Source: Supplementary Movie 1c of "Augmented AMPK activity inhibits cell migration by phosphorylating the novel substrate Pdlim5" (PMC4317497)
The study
The authors ask how AMPK, an energy-sensing kinase, relates to cell migration, looking at Pdlim5, an actin-associated scaffold protein, and its serine 177. In cultured mouse vascular smooth muscle cells they deplete endogenous Pdlim5 by siRNA and add back EGFP-tagged Pdlim5 by adenovirus: wild type, S177A (cannot be phosphorylated at this site) or S177D (mimics phosphorylation).

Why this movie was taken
It is one of three matching scratch assays (1a wild type, 1b S177A, 1c S177D). By caption and file order this is S177D; no label in the frames confirms it. No AMPK activator is added. Cells on a collagen-coated glass dish were scratched with a pipette tip 8 h after plating. Single panel, transmitted-light DIC (grey); EGFP is not shown and there is no fluorescent marker. One image every 5 min for 8 h in an incubator microscope; no clock or scale bar in the frames. The file repeats frames (about 100 distinct).

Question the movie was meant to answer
How do cells carrying S177D-Pdlim5 behave at a scratch edge over 8 h?

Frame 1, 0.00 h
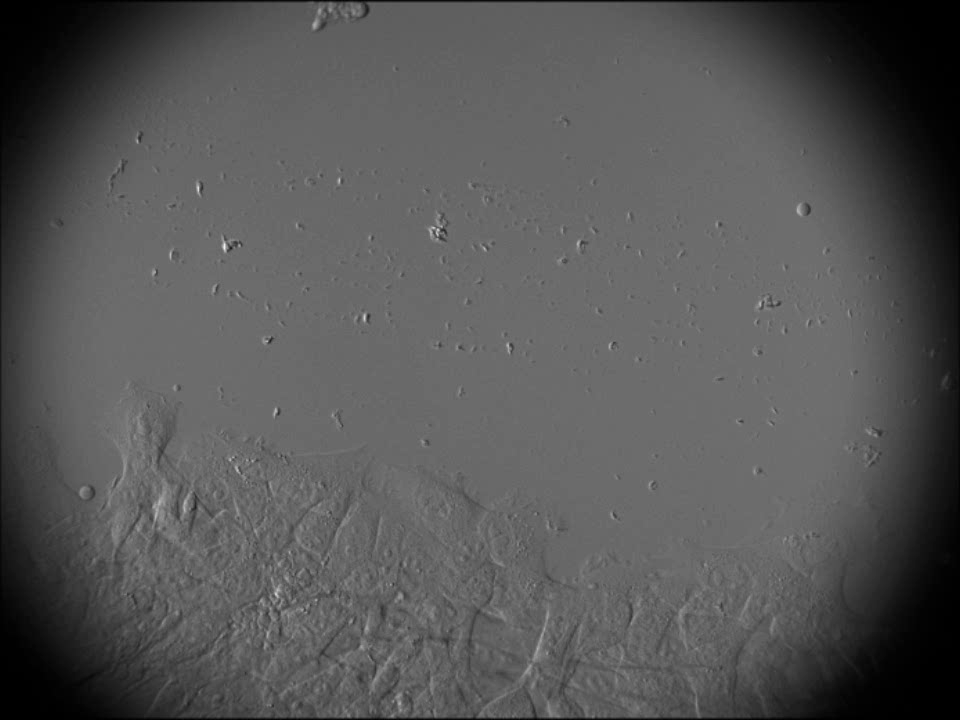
Vascular smooth muscle cells at a scratch edge have lost their neighbours on one side, and this free space normally prompts them to polarise and crawl in. In migrating cells generally, Rac1 and Arp2/3 drive branched actin assembly that pushes a thin lamellipodium forward, new adhesions grip the collagen, and myosin pulling on stress fibres brings the body along and releases the rear. Pdlim5 is a scaffold on this actin machinery. By file order these cells carry S177D, so the experiment asks whether a permanent mimic of phosphorylation at the AMPK-linked site alters migration without any AMPK activator.

At the start, the cells form a crowded, well-spread sheet, with nuclei and nucleoli visible and long straight ridges that are probably cell borders or thick actin bundles. The gap is essentially cell-free, holding only scattered remnants, and no intact opposing sheet is in view. The margin is uneven: some front cells have thin, flat edges, a taut concave border suggests contractile tension, and one cell already reaches ahead on a narrowed neck with a broad front. Such spreading may have begun before filming, or simply reflect how the tip cut the sheet. DIC shows shape, not Pdlim5 or actin, and one frame cannot show whether these edges are advancing.

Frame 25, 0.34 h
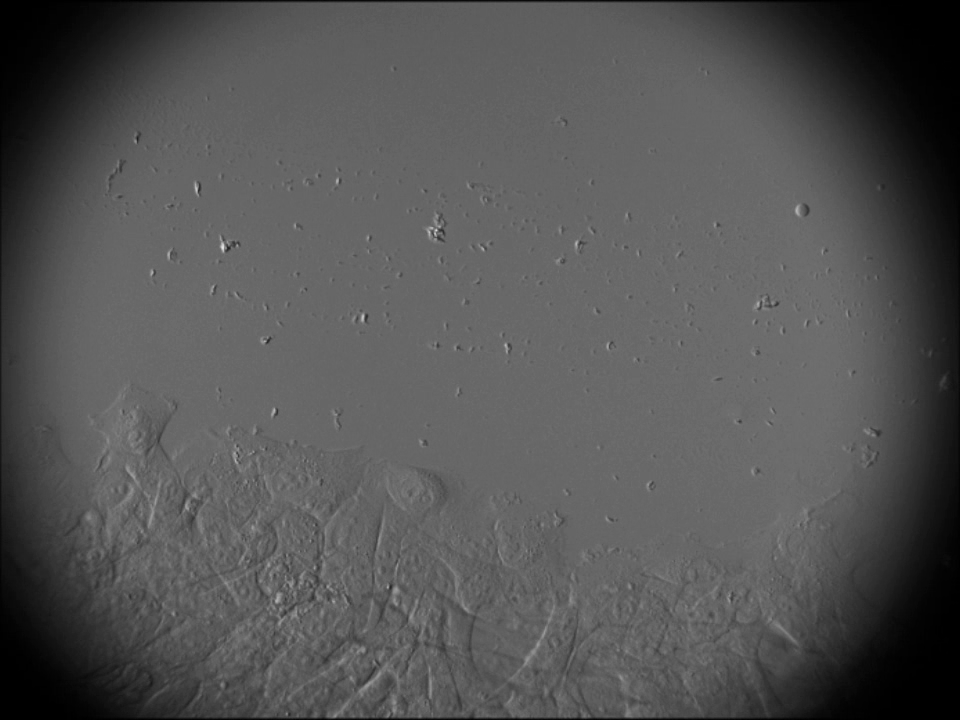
The edge cells are remodelling their shape and redistributing their bodies, but the margin as a whole has barely gained ground. The cell ahead of the sheet keeps its foremost tip in place while its front broadens sideways into angular corners. Its nucleus is now clear in this forward part, so the main cell body lies ahead of the neck, which probably acts as a trailing, tensioned connection. Sideways spreading without net advance fits lamellipodial exploration before adhesions and contraction commit to one direction.

Midway along the margin, a flat front cell has gathered into a thicker, compact mound within about 10 min, its nucleus shifting toward the gap, then holds that shape. Actomyosin contraction is a likely cause, though thickening could also precede division. At the far end of the margin, a thin, ruffled edge now reaches into the gap. Ridges rearrange behind the front too, but clearer nuclei there may partly reflect focus. Twenty minutes cannot show an S177D effect.

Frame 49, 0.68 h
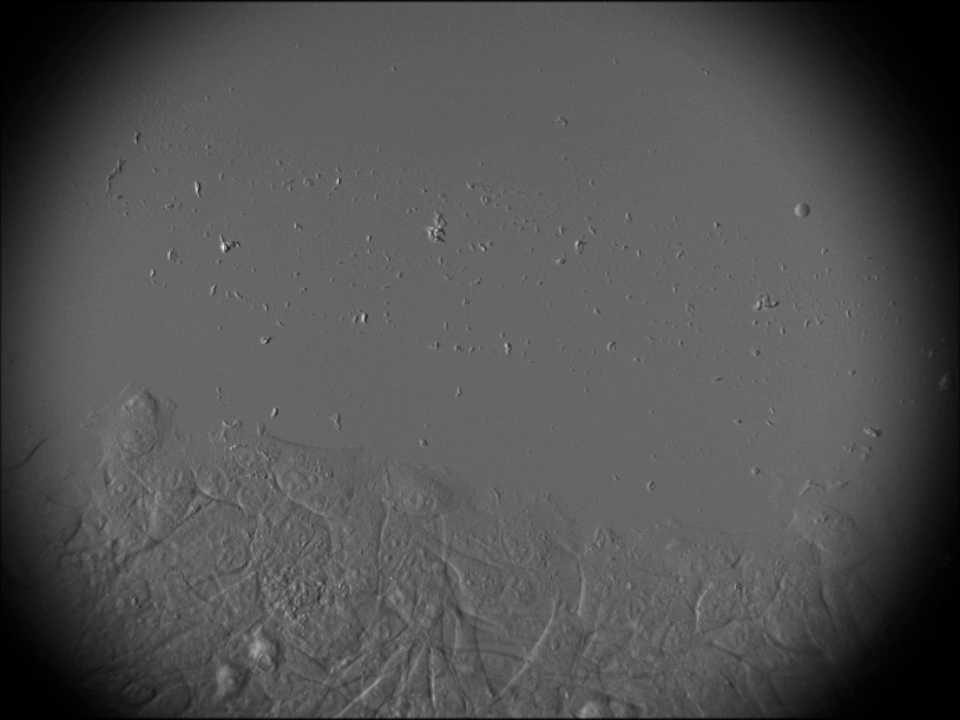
The sheet is now moving unevenly, with the first modest gain of ground along its far half. There, thin edges push a little further into the gap, and the nucleus of the far-end cell now sits close behind its front, as expected when contraction brings the body up after protrusion. The cell ahead of the sheet does not advance its tip. Its body bunches forward into a thick mound between thin corners, after a small lump, perhaps a ruffle or bleb, came and went at its front. The compact mid-margin cell has flattened again without dividing and has a thin fringe beside it, which favours a contraction and re-spreading cycle over the division I suggested.

Deep in the sheet, a cell rounded up and then became two adjacent lumpy bodies within about 15 min, probably mitosis, although blebbing death is possible until the pair re-spreads. Division adds cells but does not itself show migration, and no S177D effect can be judged yet.

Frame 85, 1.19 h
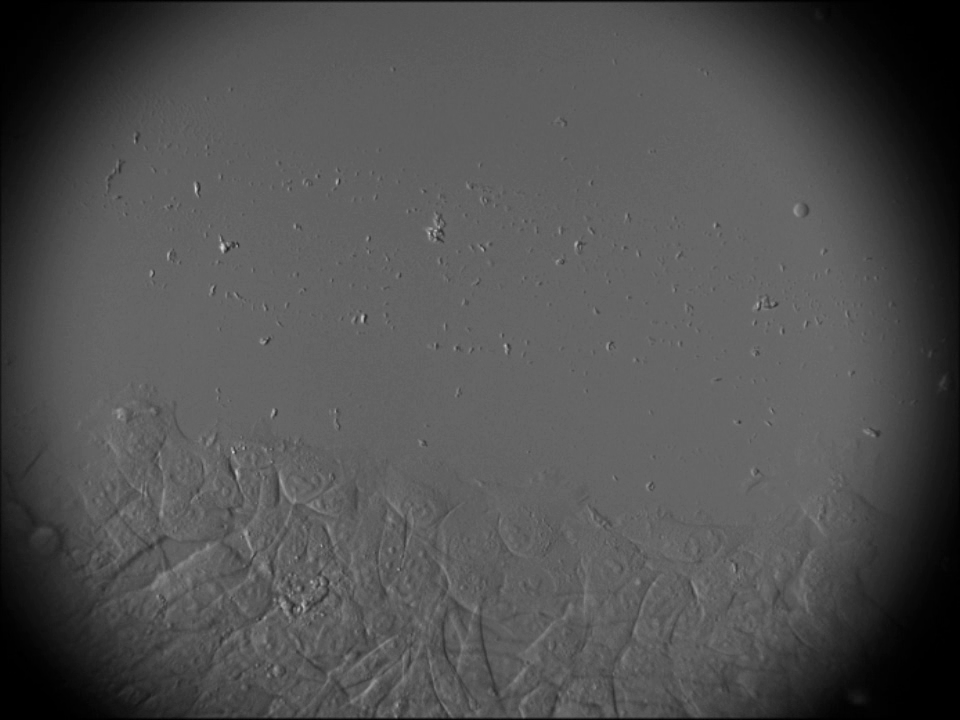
The front row is gaining ground by spreading, with advance still patchy. Against fixed remnants in the gap, thin ruffled edges move forward in the middle and far parts of the margin, and the far-end cell extends further in. The taut concave border softens into a ruffled fringe, fitting lamellipodial actin assembly beginning to outweigh edge tension. The cell furthest ahead hardly advances its tip: a round lump swells at its front, subsides by about 0.94 h and gives way to a broad, bumpy fringe, suggesting a bleb or collapsing ruffle followed by re-spreading.

Behind this cell, a long cleft opens from about 1.0 h along the border of a large, flat follower. The follower's edge thickens and draws back into a raised ridge while the cells in front keep their places, so contraction of the follower, perhaps early rounding, explains the cleft better than front cells pulling away. A very thin cell could still cover it.

The paired bodies deep in the sheet lower into two flat patches by about 0.77 h and blend into the sheet by 0.85 h. Re-spreading this soon after separating supports the mitosis I suggested. Without the matching movies, none of this can be credited to S177D.

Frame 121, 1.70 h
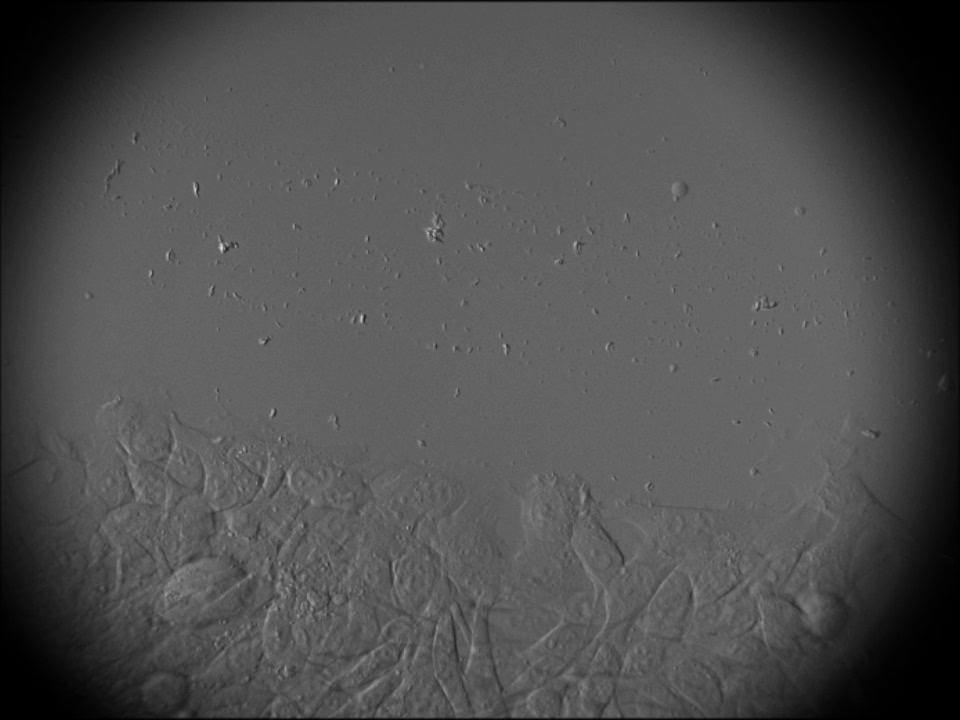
The sheet is rearranging internally more than it is advancing. The flat follower whose retracting border opened the cleft draws in further and becomes a smooth dome, perhaps entering mitosis, while cells with visible nuclei move back into the cleft and fill most of it by about 1.45 h. The cleft was therefore brief and came from a cell rounding up behind the front. The leading cell's tip gains no ground, but neighbours now spread along its outer flank.

Mid-margin, front cells draw apart and leave a smooth notch. The cell beside it gathers into a thick mound with a fan-like thin edge, then an elongated cell body lies close behind it. This suggests contraction outpacing cell-cell adhesion, followed by renewed protrusion; a very thin cell may still line the notch. Farther along, the ruffled concave border is straight and taut again, probably under actomyosin tension, while the far-end cell extends thin processes to a remnant in the gap.

Deeper in, other cells round up late, perhaps for division or through detachment. The vesicle cluster beside the dome loosens but persists, perhaps the remains of a damaged cell.

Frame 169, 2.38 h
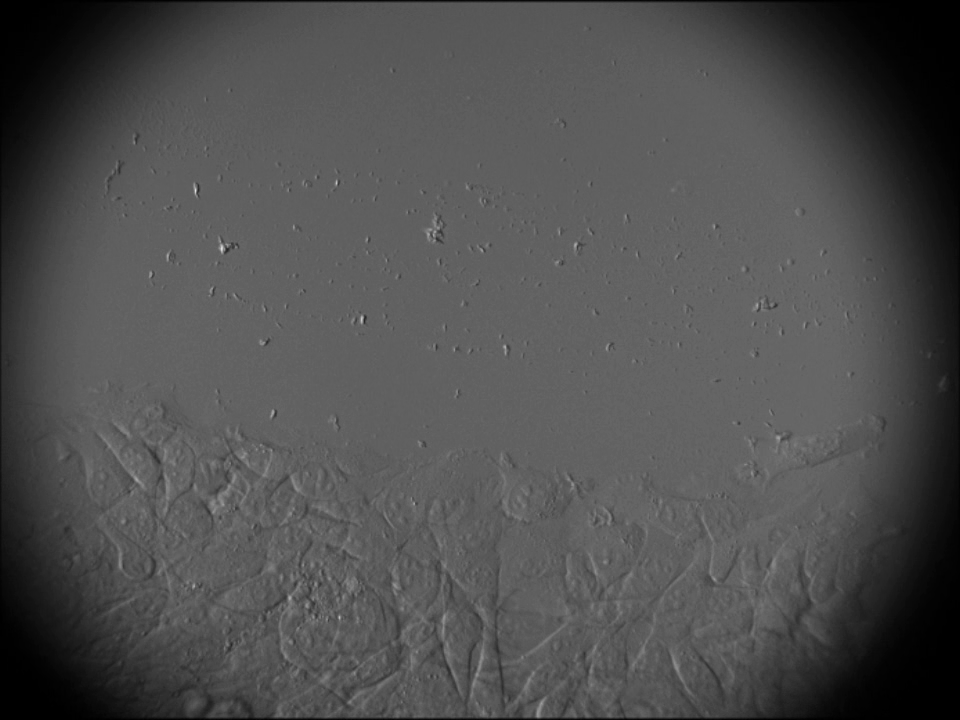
The deep dome-shaped cell was in mitosis. It becomes lobed by about 1.8 h, resolves into three rounded bodies by 1.9 h, and these elongate, re-adhere and largely flatten by 2.27 h. Re-spreading argues against blebbing death and supports a probable three-way division, perhaps from a multipolar spindle; cultured smooth muscle cells are often polyploid, but DIC cannot show spindle poles or chromosomes. The vesicle cluster beside it is still there.

At the margin, cells close the mid-margin notch with broad, thin edges. A new notch then opens beside it by 2.1-2.2 h, as one front cell gathers into a sharp wedge and its neighbour into a compact, spiky body; both re-spread and cover the notch by 2.38 h, again fitting a contraction-protrusion cycle. The far-end cell elongates, moves ahead of the sheet and then lies almost parallel to it, while the once-taut border behind advances to nearby remnants. This is the clearest gain of ground so far, though the other end gains little. Adhesions probably now hold new protrusions better, but S177D's contribution needs the matching movies.

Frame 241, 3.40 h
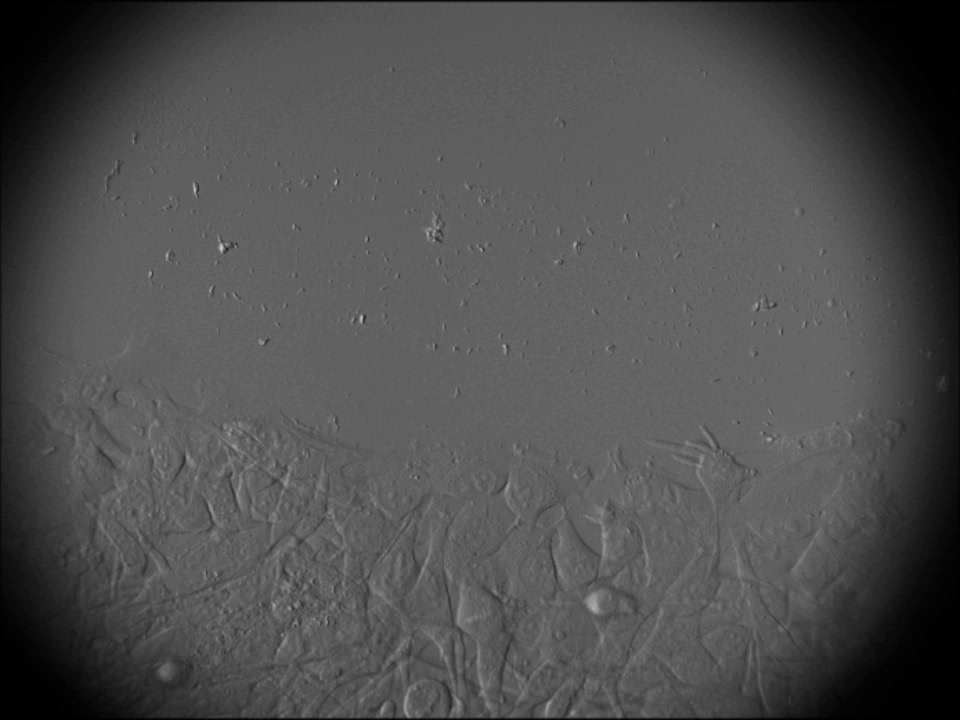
Advance has shifted to the end of the margin that had lagged. Its front cells spread a thin, fan-like sheet into the gap, mostly after 2.9 h, with concave edges between pointed corners. That shape fits lamellipodial actin assembly pushing between anchored adhesions while contractile tension draws in the edge. Beside them, cells share a long, straight border from about 2.55 h, probably bearing actomyosin tension; it reaches one remnant by 2.89 h and is bowed by 3.40 h. The central margin gains little, and the far-end cell largely stalls, still lying almost parallel to the sheet.

Near that cell, another front cell rises on a narrow body from about 2.8 h and spreads a small, thin fan ahead of it. Between about 2.95 and 3.1 h the fan gives way to stiff, finger-like spikes. The spikes therefore look like what is left of a collapsing lamella, either folds or its bundled actin; DIC cannot separate these. Deeper in, a long spindle-shaped cell thickens from about 3.1 h and is a compact lens by 3.23 h, through contraction, early mitosis or detachment. Local bursts and stalls still dominate, so S177D's effect remains unresolved.

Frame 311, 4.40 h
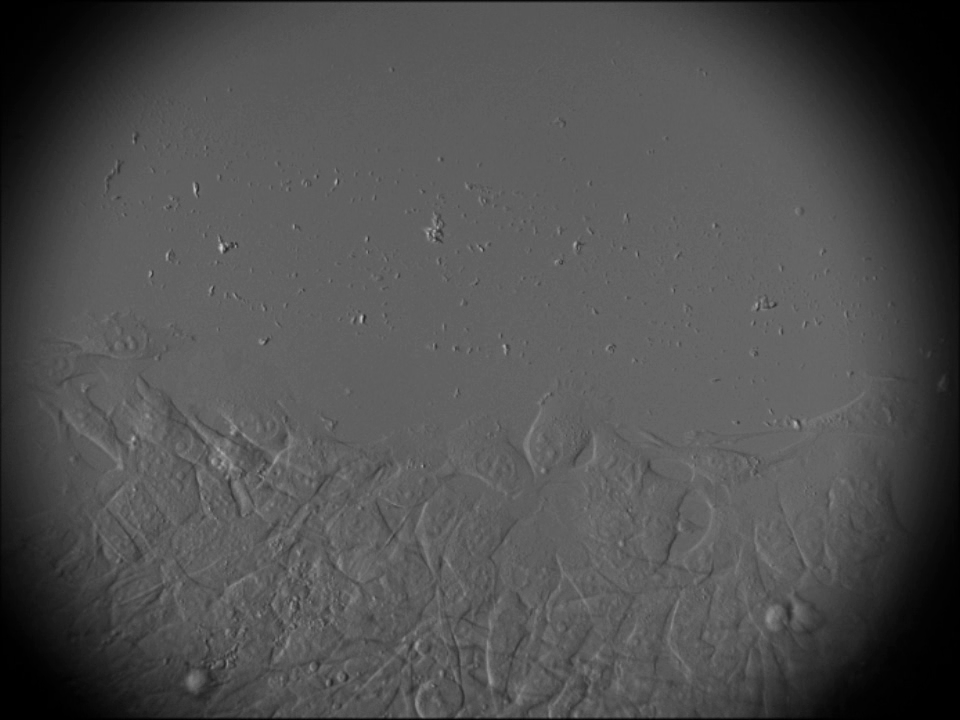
The sheet now follows some protrusions with cell bodies, which turns spreading into migration. At the end that spread a thin fan earlier, a front cell's nucleus moves into the forward area by about 3.9 h, and the cell then lies across the front with only a modest gain at its foremost edge. Actomyosin pulling against new adhesions probably brings the body up.

In the centre, two front cells pull apart by 4.07 h, one gathering into a wedge, then re-spread and close the notch by 4.23 h. One pushes ahead behind a broad thin front, the clearest central gain so far. The far-end cell stays anchored and becomes stretched thin; its neighbour's spikes vanish by 3.73 h, favouring transient folds or a collapsed lamella.

Deeper in, division is frequent. The lens-shaped cell splits by about 3.46 h into two small round bodies lined up along its old long axis, which stretch out end to end by 3.55 h and flatten by 3.63 h, so its thickening was mitotic rounding. A spherical cell splits into two bodies by 4.23 h, probably cytokinesis, and another domed cell yields a pair that flattens within 20 min, perhaps also division.

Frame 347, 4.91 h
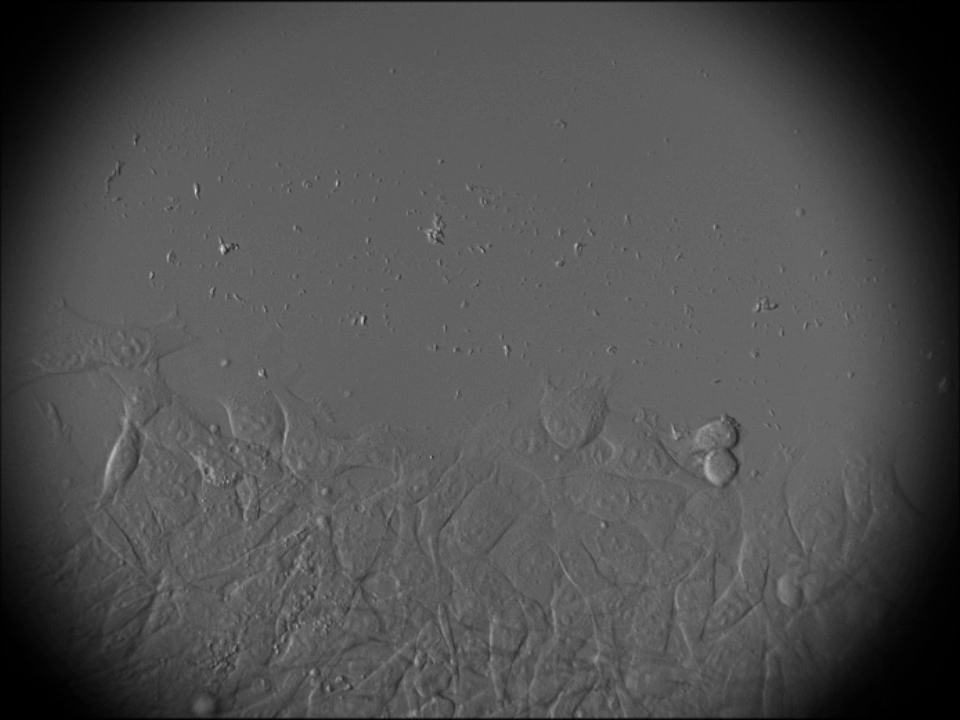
The margin loses its far-end outpost. The stretched far-end cell stays drawn into a taut strand through 4.74 h; by 4.82 h the strand is gone and a smooth sphere sits beside the elongated neighbour, which itself rounds up by 4.91 h. Release of far adhesions probably let the first cell recoil, either because actomyosin tension outran them or because the cell was entering mitosis, when adhesions are dismantled. The two rounded cells are not sister cells, because the neighbour is still flat beside the sphere at 4.82 h; a drifting cell landing there is possible.

In the centre, the leading cell's body moves forward, then thickens behind a spiky front, perhaps retraction fibres as the lamella draws back. At the opposite end, the front cell sends pointed processes into the gap, while the cell behind contracts into a spindle and bares ground beside it. Deeper in, a small opening between cells closes by 4.57 h. The rounded pair I called cytokinesis is slow to re-spread: one body lowers and stretches by about 4.55 h, while the other stays round.

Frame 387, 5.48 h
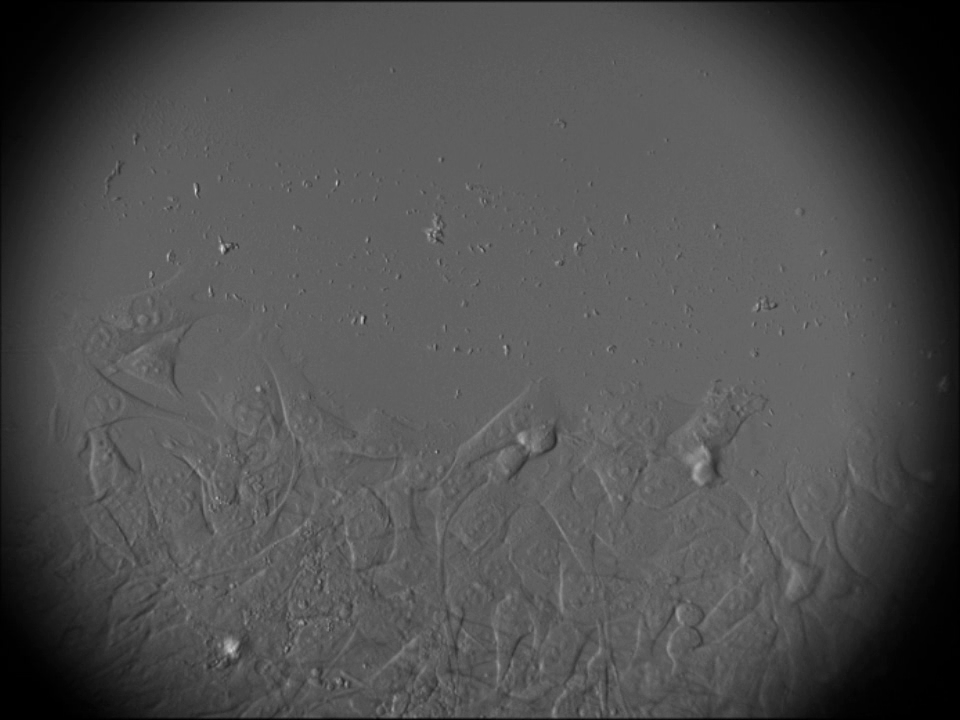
A leader cell in the central margin stops migrating to divide. It rounds to a smooth sphere by 5.09-5.19 h, cleaves by 5.29 h, and its two daughters separate and start to flatten by 5.48 h. Mitotic cells generally dismantle focal adhesions and build a stiff actomyosin cortex, so the spikes I saw at 4.91 h were probably retraction fibres of mitotic rounding, rather than a simple lamella collapse. Deeper in, a teardrop-shaped cell also becomes two bodies by 5.48 h, probably another division.

At the far end, one of the two rounded cells re-spreads from 5.01 h and sends a ruffled front into the gap, so its loss of adhesion was reversible. Its partner stays spherical until 5.38 h, then turns lobed, through cleavage or blebbing.

The clearest gain is at the opposite end, where front cells push thin sheets forward, nuclei move up, and the narrow follower widens into a triangle. Division adds cells at the edge, so advance is not purely migration, and S177D's role remains unresolved.

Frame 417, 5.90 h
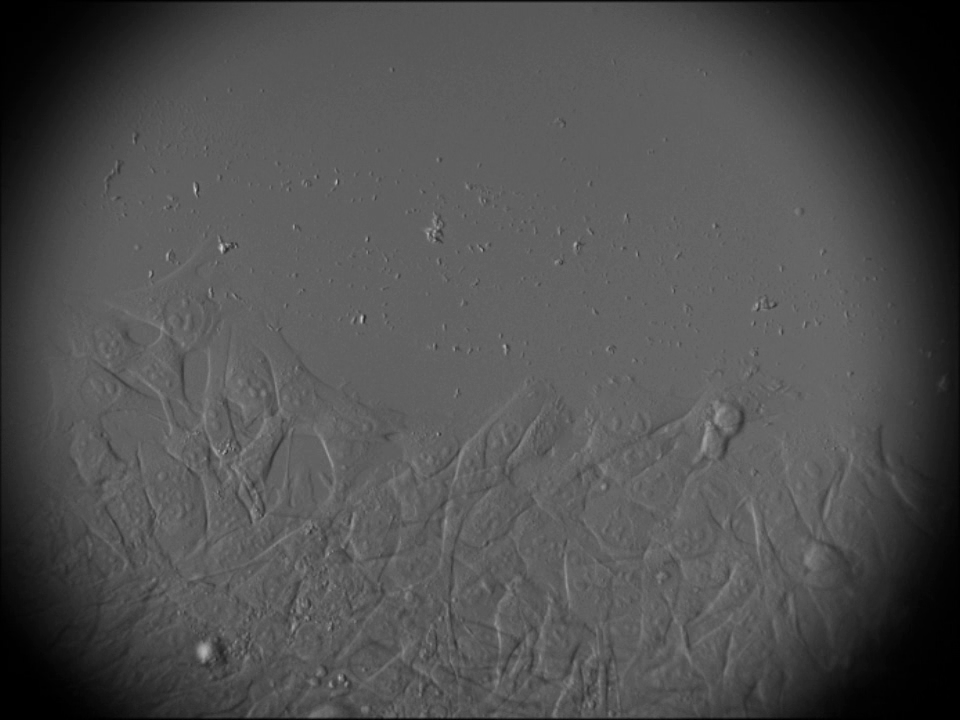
The lagging end has become the leading one, as cells there convert protrusion into body translocation. Its front cell extends a pointed process to a remnant in the gap, its nucleus follows forward, and neighbours fill most of the bare bay behind, consistent with new adhesions holding while actomyosin pulls the body up.

That pull seems to strain the sheet: between 5.83 and 5.90 h a hole opens behind the front row, with curved edges and thin strands across it. The speed and shape suggest recoil of cells under tension, with the strands probably retraction fibres or stretched contacts.

The central daughters flatten by about 5.83 h and show nuclei near the edge, which confirms division; the deeper pair also flattens by about 5.7 h, supporting mitosis there. At the far end, the lobed cell resolves into two bodies that shift toward the gap but stay thick, so cleavage is likely but unproven, while the ruffled front beside them thins to a ragged fringe. Behind the far end, the rounded pair left by the 4.2 h division is still there, its two bodies now pressed together into one raised, domed mass.

